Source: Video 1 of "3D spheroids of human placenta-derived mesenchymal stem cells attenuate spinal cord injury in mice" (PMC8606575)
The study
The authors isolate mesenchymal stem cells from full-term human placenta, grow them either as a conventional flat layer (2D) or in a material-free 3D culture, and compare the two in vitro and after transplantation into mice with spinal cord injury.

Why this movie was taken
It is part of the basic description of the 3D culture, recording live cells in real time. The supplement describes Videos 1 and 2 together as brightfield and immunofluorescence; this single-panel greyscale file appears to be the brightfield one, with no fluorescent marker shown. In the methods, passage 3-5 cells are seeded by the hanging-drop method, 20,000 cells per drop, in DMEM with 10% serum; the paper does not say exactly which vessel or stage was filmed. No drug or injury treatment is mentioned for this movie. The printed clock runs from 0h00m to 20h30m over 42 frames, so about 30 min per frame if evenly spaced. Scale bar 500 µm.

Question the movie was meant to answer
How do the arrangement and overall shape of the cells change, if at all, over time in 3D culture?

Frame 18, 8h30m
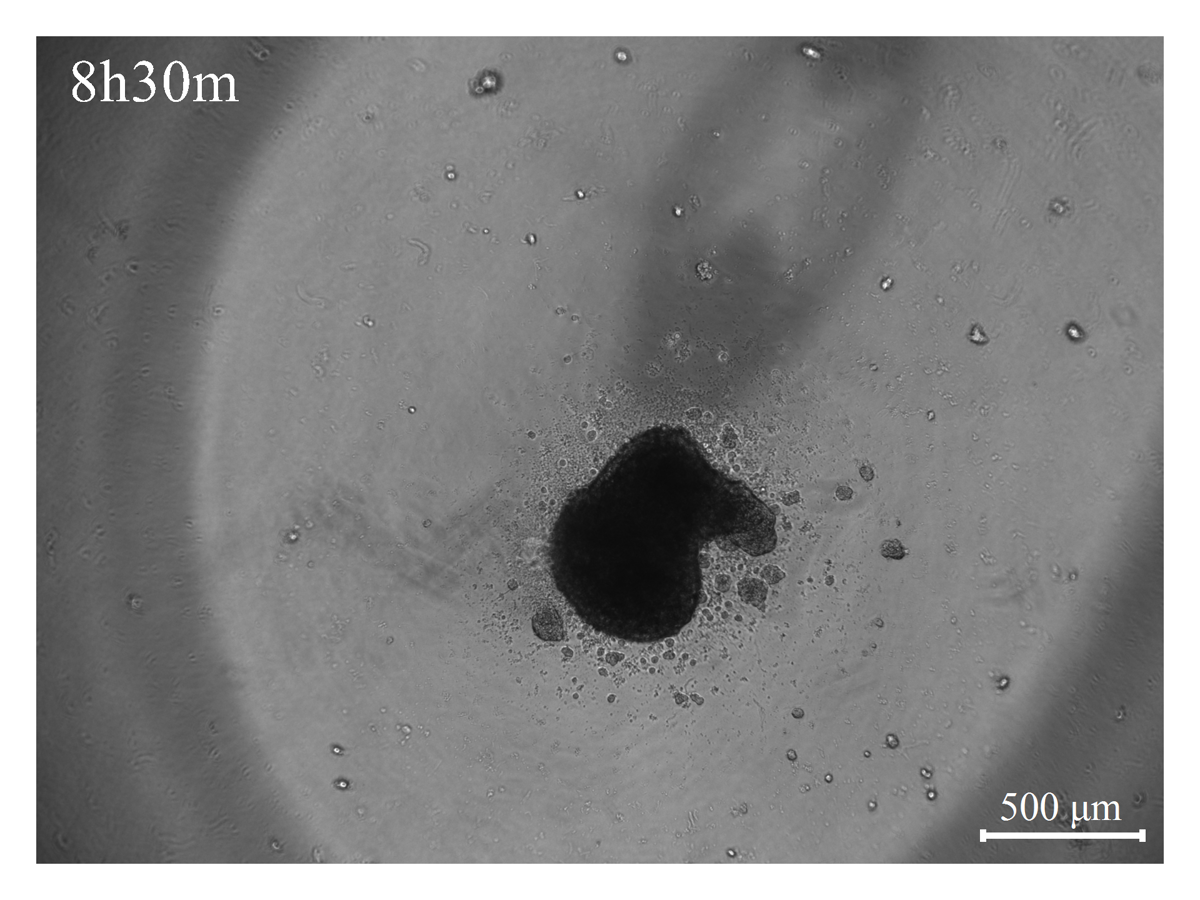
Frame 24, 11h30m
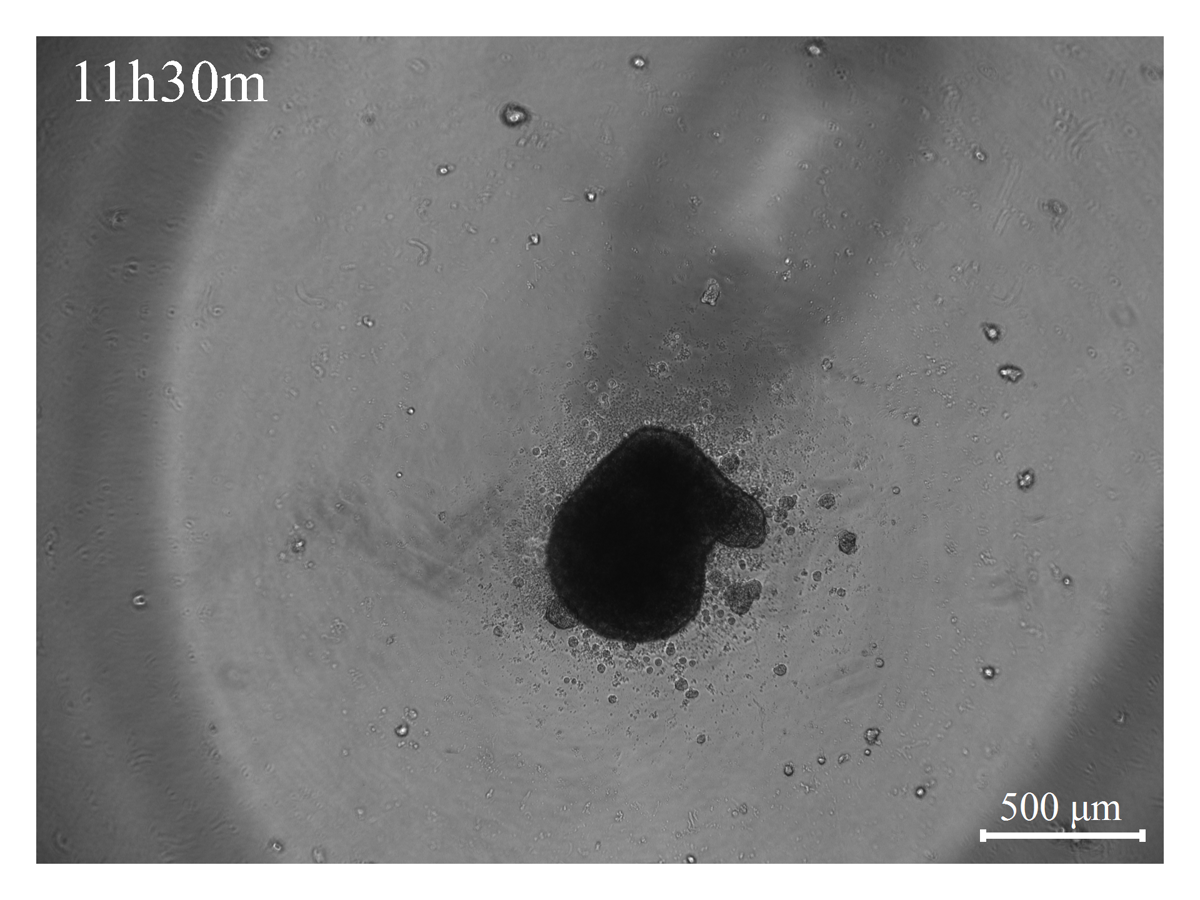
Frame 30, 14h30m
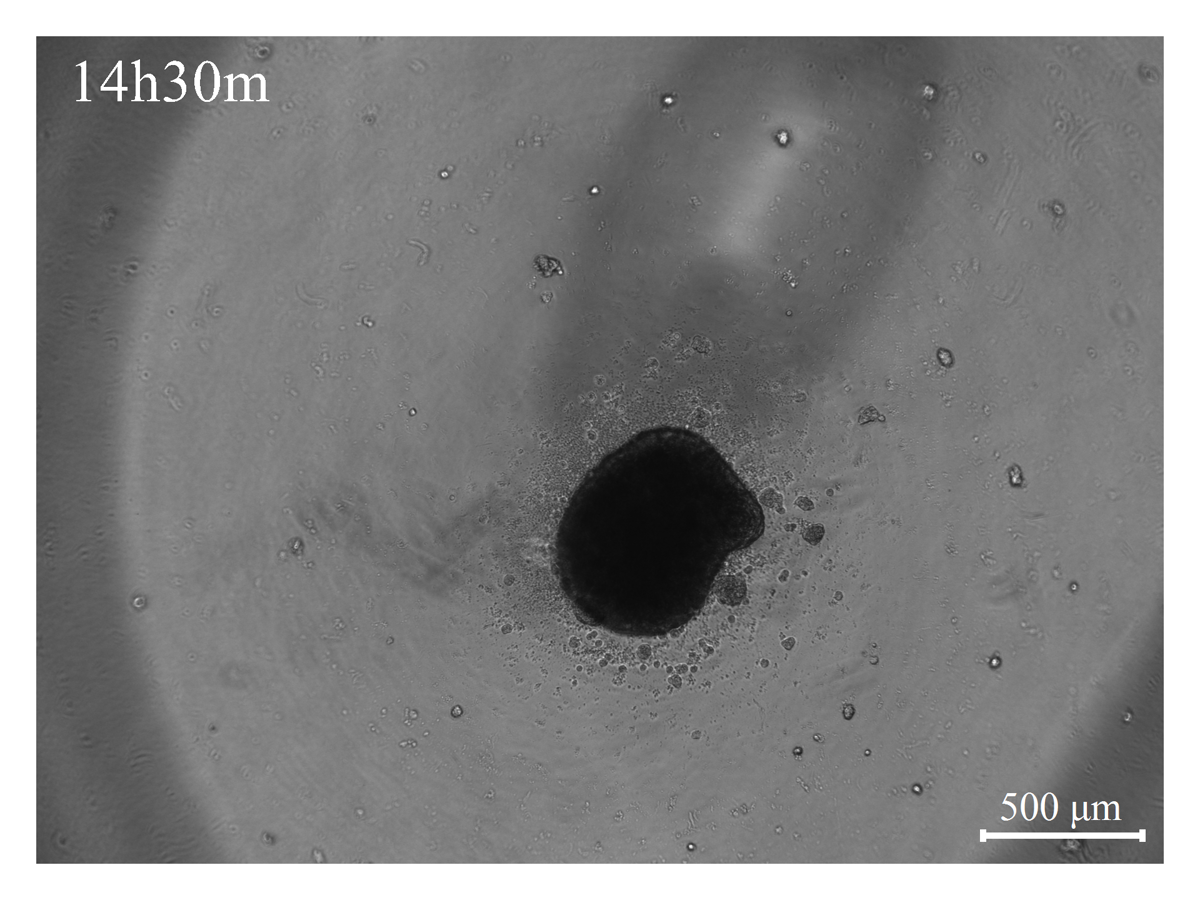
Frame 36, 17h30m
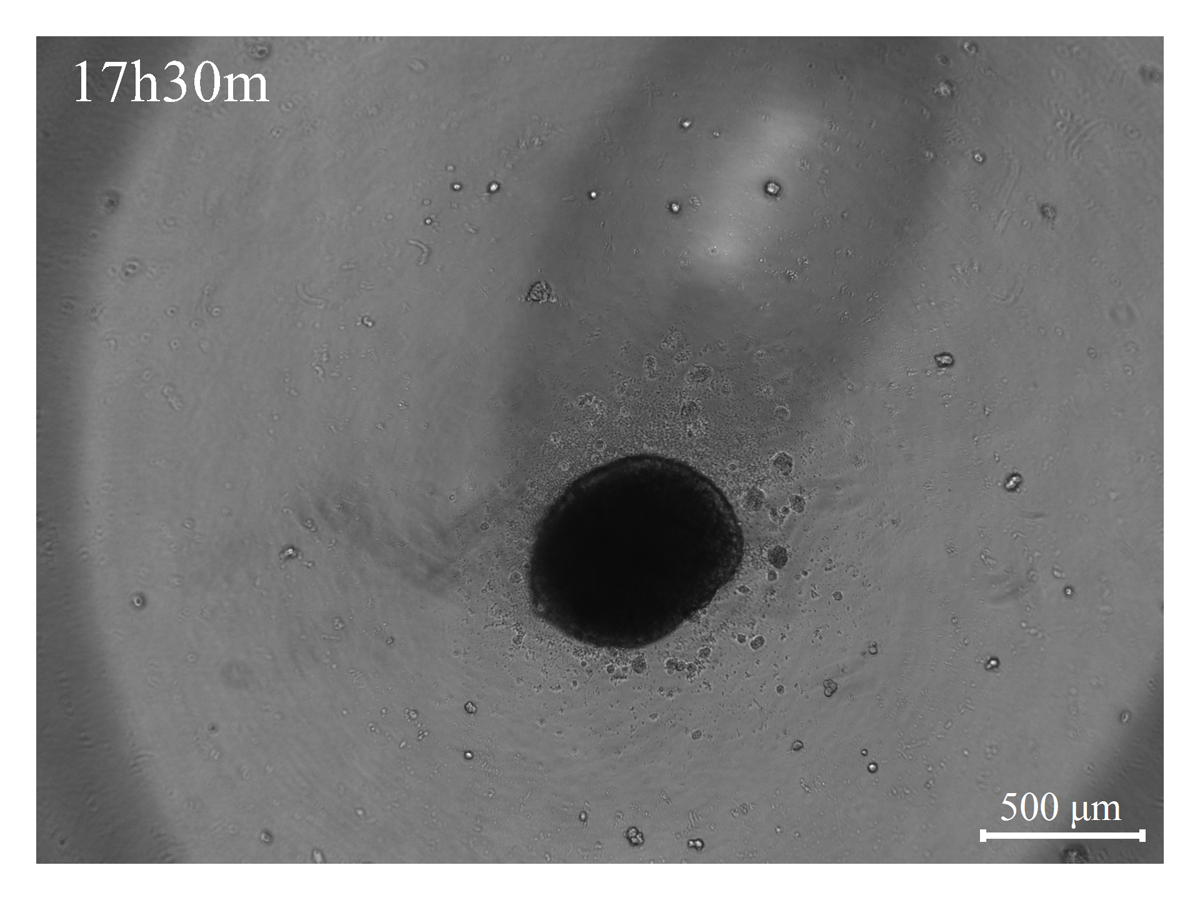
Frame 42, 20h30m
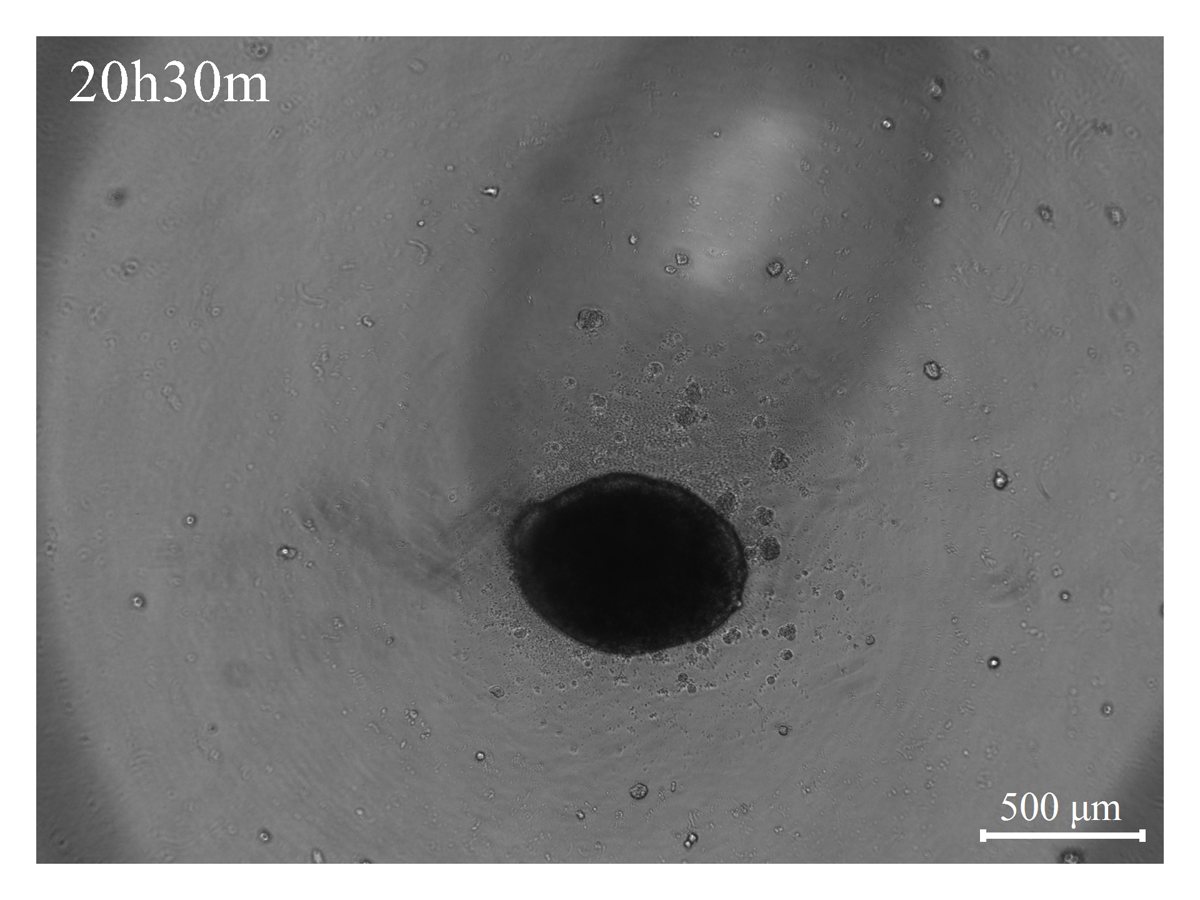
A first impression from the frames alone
A nearly round spheroid becomes more oval again while its long axis swings. Frames show the smooth body turning from about 16h00 and lengthening from about 660 to 730 µm by 20h30m, with a short axis near 550 µm and a slightly larger projected area. Adhesive tissue under surface tension is expected to approach a sphere, so the outline moves the wrong way. In-plane rotation cannot lengthen an outline. Inference: a flattened body (a folded pancake, not a sphere) is rolling or tilting and showing a broader face. Active surface-cell flow, collective rotation or flattening against the surface are alternatives. If it is tilting, the earlier 'rounding' may have been partly a viewing-angle effect.

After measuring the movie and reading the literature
A rounded stem-cell ball turns oval again
In one filmed stem-cell clump, the outline lengthens again after rounding up at about 16 h, not because the visible tissue stretches but because previously unseen tissue appears at one end, perhaps as the clump tilts.

There is one spheroid here, no depth information and no fixed control, so neither tilting nor an active cause can be proved.

The paper says placental stem cells reach 'a standard sphere' at about 16 h. The movie runs 4.5 h longer, and the outline becomes more oval: 654 x 544 µm at 16h00, 710 x 537 µm at 20h30, aspect 1.20 to 1.32, area +7.5%, with thresholds relative to the dimming background. A looser threshold gives 661 to 738 µm. The static background moves by 0.2 px or less. The observation is right.

Video 2 is the same spheroid in GFP. It is no repeat, but its texture can be tracked. If tissue were lengthening, points should separate along the long axis. Instead the visible face contracts (stretches 0.96 and 0.78, frames 32-41) while the outline lengthens. The outline axis turns about 62 deg, the texture only 28 deg. The silhouette is therefore being made by different tissue.

Where does it come from? In 9 of 9 intervals tissue withdraws from the left rim, by 35-41 px in all, against 5 of 9 and about -2 px in the control frames 22-31. A small docked aggregate is carried from that rim into the face, and the rim becomes blurred and translucent. Unseen tissue enters at that end.

Tilting of a non-spherical body is the simplest reading, about 45%. It predicts that tissue should vanish over the opposite rim. The evidence is weak: 7 of 9 intervals, but only 11 px, and in brightfield the control period gives 7 of 9 and 9 px. The dome-shaped velocity profile resembles a synthetic roll, but becomes nearly flat when the control is subtracted, and cap growth shifts the outline centre and so mimics drift. Drift also starts before most lengthening. A hidden lobe emerging (about 30%) or surface cells flowing over a still core (about 22%) remain open. The first reader's 'folded pancake' is not shown. Nor is earlier rounding merely a viewing effect, since the notch visibly closes.

Outline tracking of aggregation is routine, and rotating tissue spheres are known. The source paper does not mention the late elongation in the passages and figures I read. What remains is modest: in this spheroid, a round silhouette at 16 h was not the end state, and its later lengthening was not stretching of the tissue in view. A few optical stacks would decide between tilt, lobe and surface flow.

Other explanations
A hidden lobe, or folded part of the original ring, emerging at the left end without whole-body tilt (about 30%). For: trailing opening is about three times the leading closure; a bump and translucent cap at the upper left, frames 40-42; the body began as a folded ring with an arm. Against: the docked aggregate and surrounding tissue also move into the face before the cap is obvious; does not by itself predict the slight leading closure in GFP (11 px against -7 in control).
Surface-cell flow over a still core, or a cap of cells advancing at that end (about 22%). For: non-rigid, convergent texture; blurred fringe. Against: no direct evidence. Widefield GFP mainly shows surface, and my synthetic test did not include this case, so it is untested.
True stretching, or spreading on the surface (about 2%). Against: visible tissue shortens along both principal directions.
Drift, focus, threshold or exposure artefact (about 1%): jitter 0.2 px or less, relative thresholds, two channels.
In-plane rotation alone is excluded: it cannot lengthen an outline.

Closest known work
Nearest, PMC6023212 (opened at search passages): time-lapse brightfield of about 720 aggregating spheroids over 16 h with axis lengths, area and circularity reaching steady state. Same: 2D outline of aggregation. Differs: no re-elongation or tilt in the passages read, no texture tracking.
PMC10039078 (opened at search passages): collective rotation of spherical tissues tracked in 3D. Same: turning of a closed cell ball. Differs: 3D tracking and persistent rotation; here one aggregate, tilt inferred only.
PMC7387529 (opened at search passages): fusing MSC spheroids depart from the liquid-drop model, with elongated intermediates. Differs: fusion of pairs, no elongation after rounding seen in the passages.
PMC6308197 (opened at search passages): contracting rod microtissues in moulds. Differs: confined rods.
PMC6187528 (abstract only): 3D rotation of single cells from one-camera optical flow.
What is left as new: in one spheroid, the late lengthening coincides with contraction of the visible tissue and entry of unseen tissue at one end.

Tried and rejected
First GFP segmentation caught the white page border and was redone; the first scale reading failed for the same reason. Drift, dimming and fixed thresholds rejected as causes. True stretching and pure in-plane rotation rejected. My earlier reading, that rolling was about 70% likely on a dome-shaped velocity profile and leading-gap asymmetry, was withdrawn after the rim test: leading-rim closure in brightfield was no greater than in the control. Flow residuals are larger at 36-37, 39-40 and 41-42; frame 42 was left out of pooled counts. The synthetic control covers a rolling ellipsoid only. Ten searches of open titles and abstracts found no report of an MSC spheroid re-elongating by tilting.

